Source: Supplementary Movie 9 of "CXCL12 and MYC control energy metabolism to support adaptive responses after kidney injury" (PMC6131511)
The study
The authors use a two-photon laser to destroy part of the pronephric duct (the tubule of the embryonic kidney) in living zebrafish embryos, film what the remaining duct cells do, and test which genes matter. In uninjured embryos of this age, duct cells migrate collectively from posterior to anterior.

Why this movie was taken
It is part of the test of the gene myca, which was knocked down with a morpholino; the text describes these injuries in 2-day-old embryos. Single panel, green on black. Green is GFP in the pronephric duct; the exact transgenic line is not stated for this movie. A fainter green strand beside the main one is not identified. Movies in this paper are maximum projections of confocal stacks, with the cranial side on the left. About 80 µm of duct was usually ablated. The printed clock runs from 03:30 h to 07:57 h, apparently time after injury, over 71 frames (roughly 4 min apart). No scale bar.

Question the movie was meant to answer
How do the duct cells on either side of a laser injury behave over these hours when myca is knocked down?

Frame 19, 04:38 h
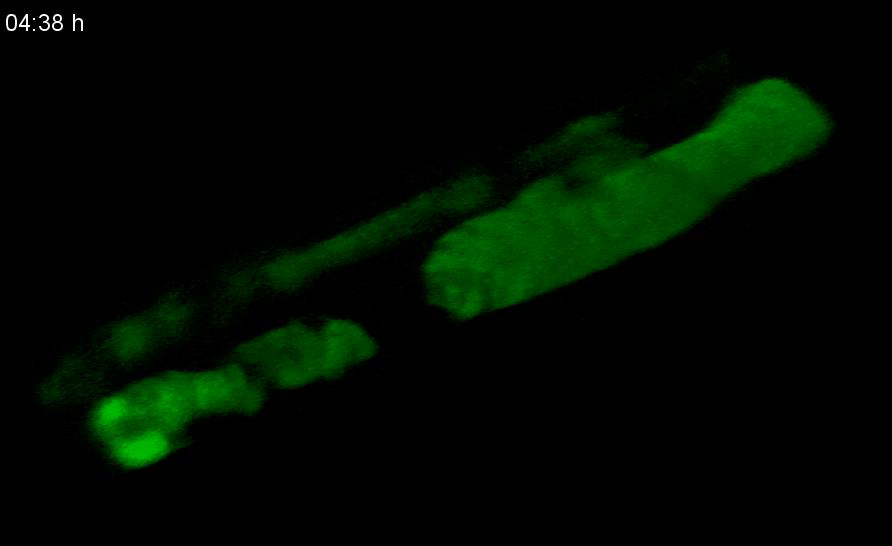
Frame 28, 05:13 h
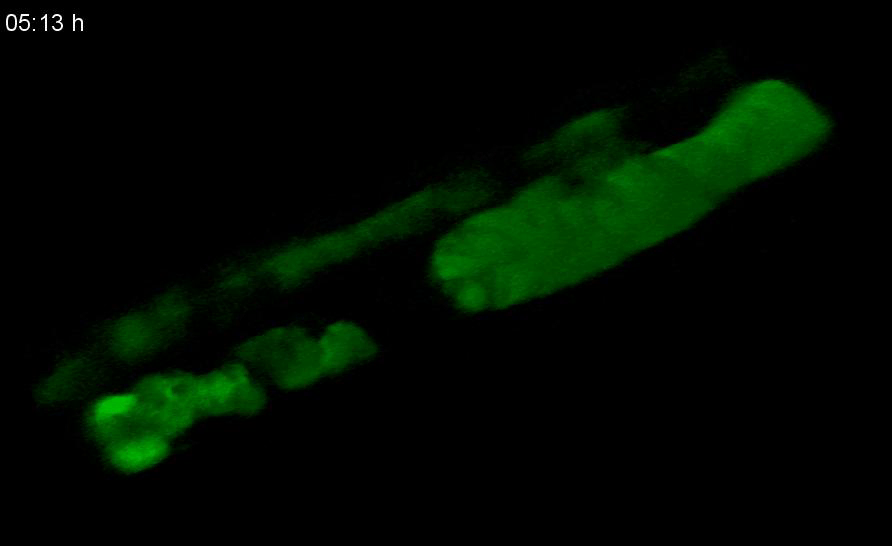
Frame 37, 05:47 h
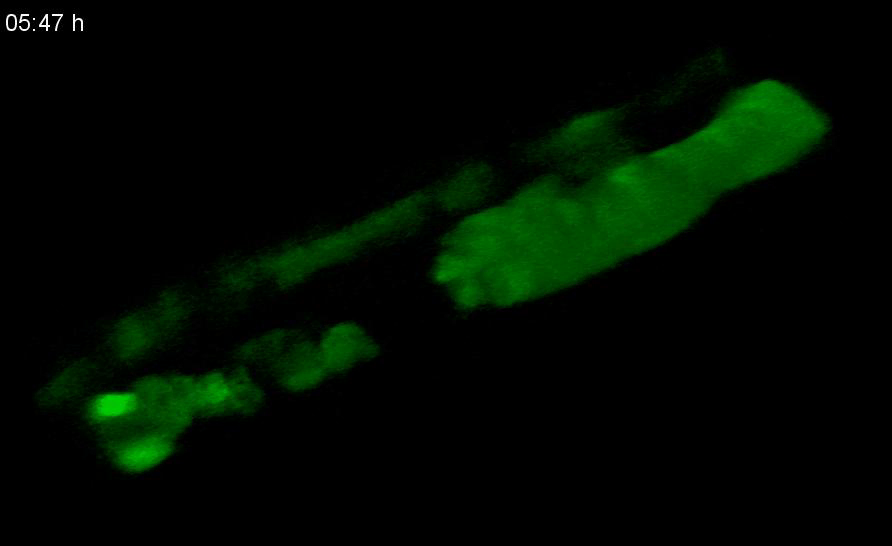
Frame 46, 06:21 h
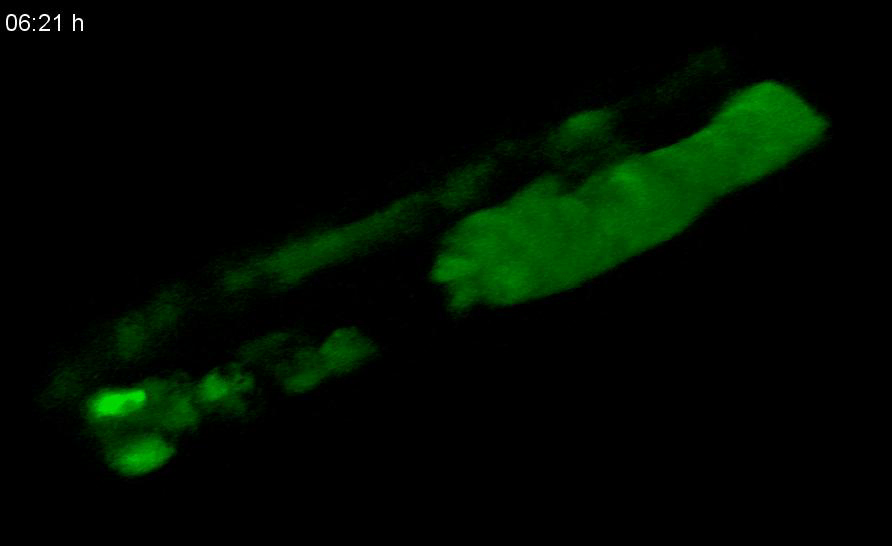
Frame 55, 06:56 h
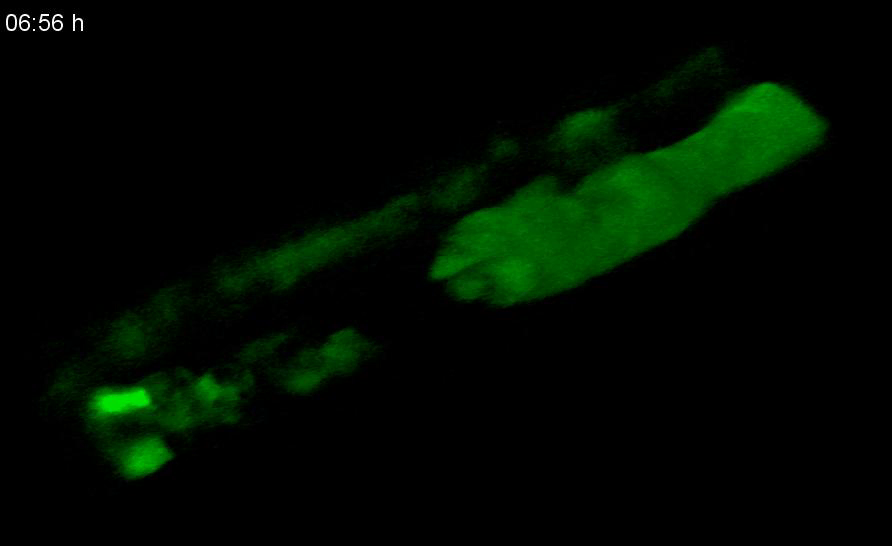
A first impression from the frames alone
One cranial cell or cluster becomes the brightest object as its neighbours fade, elongates toward the wound with a squared end, then loses its front and shortens. Seen in the frames: a compact bright spot stands out by 04:38, keeps brightening, and lengthens in steps toward the wound until about 06:56. Its outline is sharp and nearly rectangular. From 07:03 a thin sliver lies at its wound-facing end, and the body shortens to a block by about 07:30. The cells next to it dim and become mottled throughout, so gain change or bleaching cannot explain the contrast. Inference: (a) a dying cell condenses and concentrates its GFP, then fragments; (b) a survivor raises reporter expression and starts the expected caudal reversal alone, then fails; (c) released cells or GFP-rich debris pack the blocked lumen as a cast, which would explain the squared shape. The notes covered shape change and rounding. They did not consider a luminal cast, or ask why this object brightens.

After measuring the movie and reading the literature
One bright remnant persists in a fading duct stump
In one myca-knockdown zebrafish embryo with a laser-cut kidney duct, the head-side stump loses much of its green signal while one compact patch keeps its brightness, gains a bright extension toward the wound over about two hours, and then loses most of it.

What cannot be tested comes first. There is no death dye, nuclear or lumen marker, z-stack or matched control, and this is one block in one embryo. Its fate, and any role of myca, remain open.

The movie shows a duct severed by laser in a myca-knockdown embryo. The caudal duct stays continuous and brightens, while the cranial stump fades and breaks up (1330k to 841k summed green, against 2826k to 3633k caudally). One patch in the stump's upper arm stays bright. Of four stump parts followed, it alone (1 of 4) holds its level relative to the caudal duct.

The first reader saw this correctly but overstated two points. The patch does not arise at 04:38; it is bright in frame 1 and stands out as its surroundings dim. And most of its brightening is shared: the ratio to the caudal duct moves only from 2.24 to 2.45. The shared rise is unexplained. It is graded along the duct, but my noise test was mixed, so a gain change is not excluded.

The elongation is a front lobe. The wound-facing edge advances from x=129 to x=150 between frames 23 and 55. The lobe climbs from 0.93 to 2.01, with a waist behind it, and falls to about 1.1 by frame 63, with a partial rebound at frame 67. A sliver appears between frames 55 and 56 as the front is lost.

Some measurements cut the other way. The foot's brightest pixels hold in raw value. The block's raw integral above a fixed threshold never falls. Edges wander, and the caudal duct jumps at frames 22-23. The oblique view may cut the tube at the volume's edge (inferred), so depth overlap is possible.

GFP loss in laser-injured pronephros has been tied to death by propidium iodide, and debris plugs are known (PMC4092191). The plainest reading is therefore a degenerating stump with a late GFP-retaining remnant, dying or compacting. Simple condensation fits poorly, because the normalised integral nearly doubled by frame 51. A survivor that extends and retracts is the main rival; a luminal cast is less likely.

The source paper prints frames with the block in Supplementary Fig. 9b, but describes only stationary cells. None of four other movies has a comparable stump. The useful caution is narrow: in this embryo, 'stationary' omits that the cranial stump fades and fragments.

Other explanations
1. Living survivor that extends and retracts (about 22%). For: gradual directed lengthening with a nearly fixed back edge, lobe reaching core brightness, quick loss with a trailing piece. Against: waist at f43-53 suggests two objects; the body does not advance; no viability marker.
2. GFP-rich luminal cast (about 10%). For: debris plugs are known after laser injury. Against: the dark space between the arms is the likelier lumen, so the block seems to sit in the wall (inference from images). No lumen marker.
3. New reporter expression (about 5%). Against: the core is almost flat relative to the caudal duct. For: its absolute level rises, and the cause of the shared rise is unknown.
4. Optical or rendering effect (about 18%). For: oblique 3D rendering (inferred from Movie 8's axes); the bright arm is where the imaged volume may end, so the 'bent end' may be a cut face (inference); left strand edge wanders and one caudal jump occurs at f22-23; the lobe could be depth overlap. Against: block, foot and neighbours, all close together, diverge; the lobe's rise and fall has no matching caudal jump (1.4 times median at f55-56).
Display gain: a uniform gain change does not explain graded caudal brightening (front +15%, rear +67%). The noise test was unvalidated and mixed: variance/mean was flat at brightness 85-120 but rose from 0.058 to 0.159 at 55-70, so gain change is not excluded.

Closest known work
Nearest opened: PMC4092191 (passages). Same: laser-injured zebrafish pronephros, GFP loss coinciding with propidium iodide entry, debris plugs. Differs: older larvae (5-7 dpf in the examples read), irradiated cells dying within about an hour. What is left as new: hours-long fading of the cranial stump in one myca morphant, and one block that keeps GFP and lengthens then shortens. The passages read do not describe these; the whole paper was not read.
PMC6131511 (source, opened): prints frames of this event without describing it.
PMC9322613 and PMC9455417 (passages): same injury model; no match in the passages searched.
PMC10329692 (abstract only): stressed neuronal cells bleb, condense and may recover; only a precedent for uncertain fate.

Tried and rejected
Uniform display gain as the whole cause: rejected for the contrast, since neighbours fall while the block holds; not excluded as part of the shared brightening (mixed, unvalidated noise test). Sudden onset at f19: rejected, spot present in f1. Splice at the front loss: not supported; duplicates lie elsewhere and the caudal change at f55-56 is 1.4 times median. Rigid whole-field drift: small by caudal registration, but edges wander, so depth shift remains possible. Simple condensation of one object: disfavoured to f51. First block tracks were cropped at y=400 and were redone. Literature searches for GFP concentration in dying cells and for survivor protrusions gave no direct match.

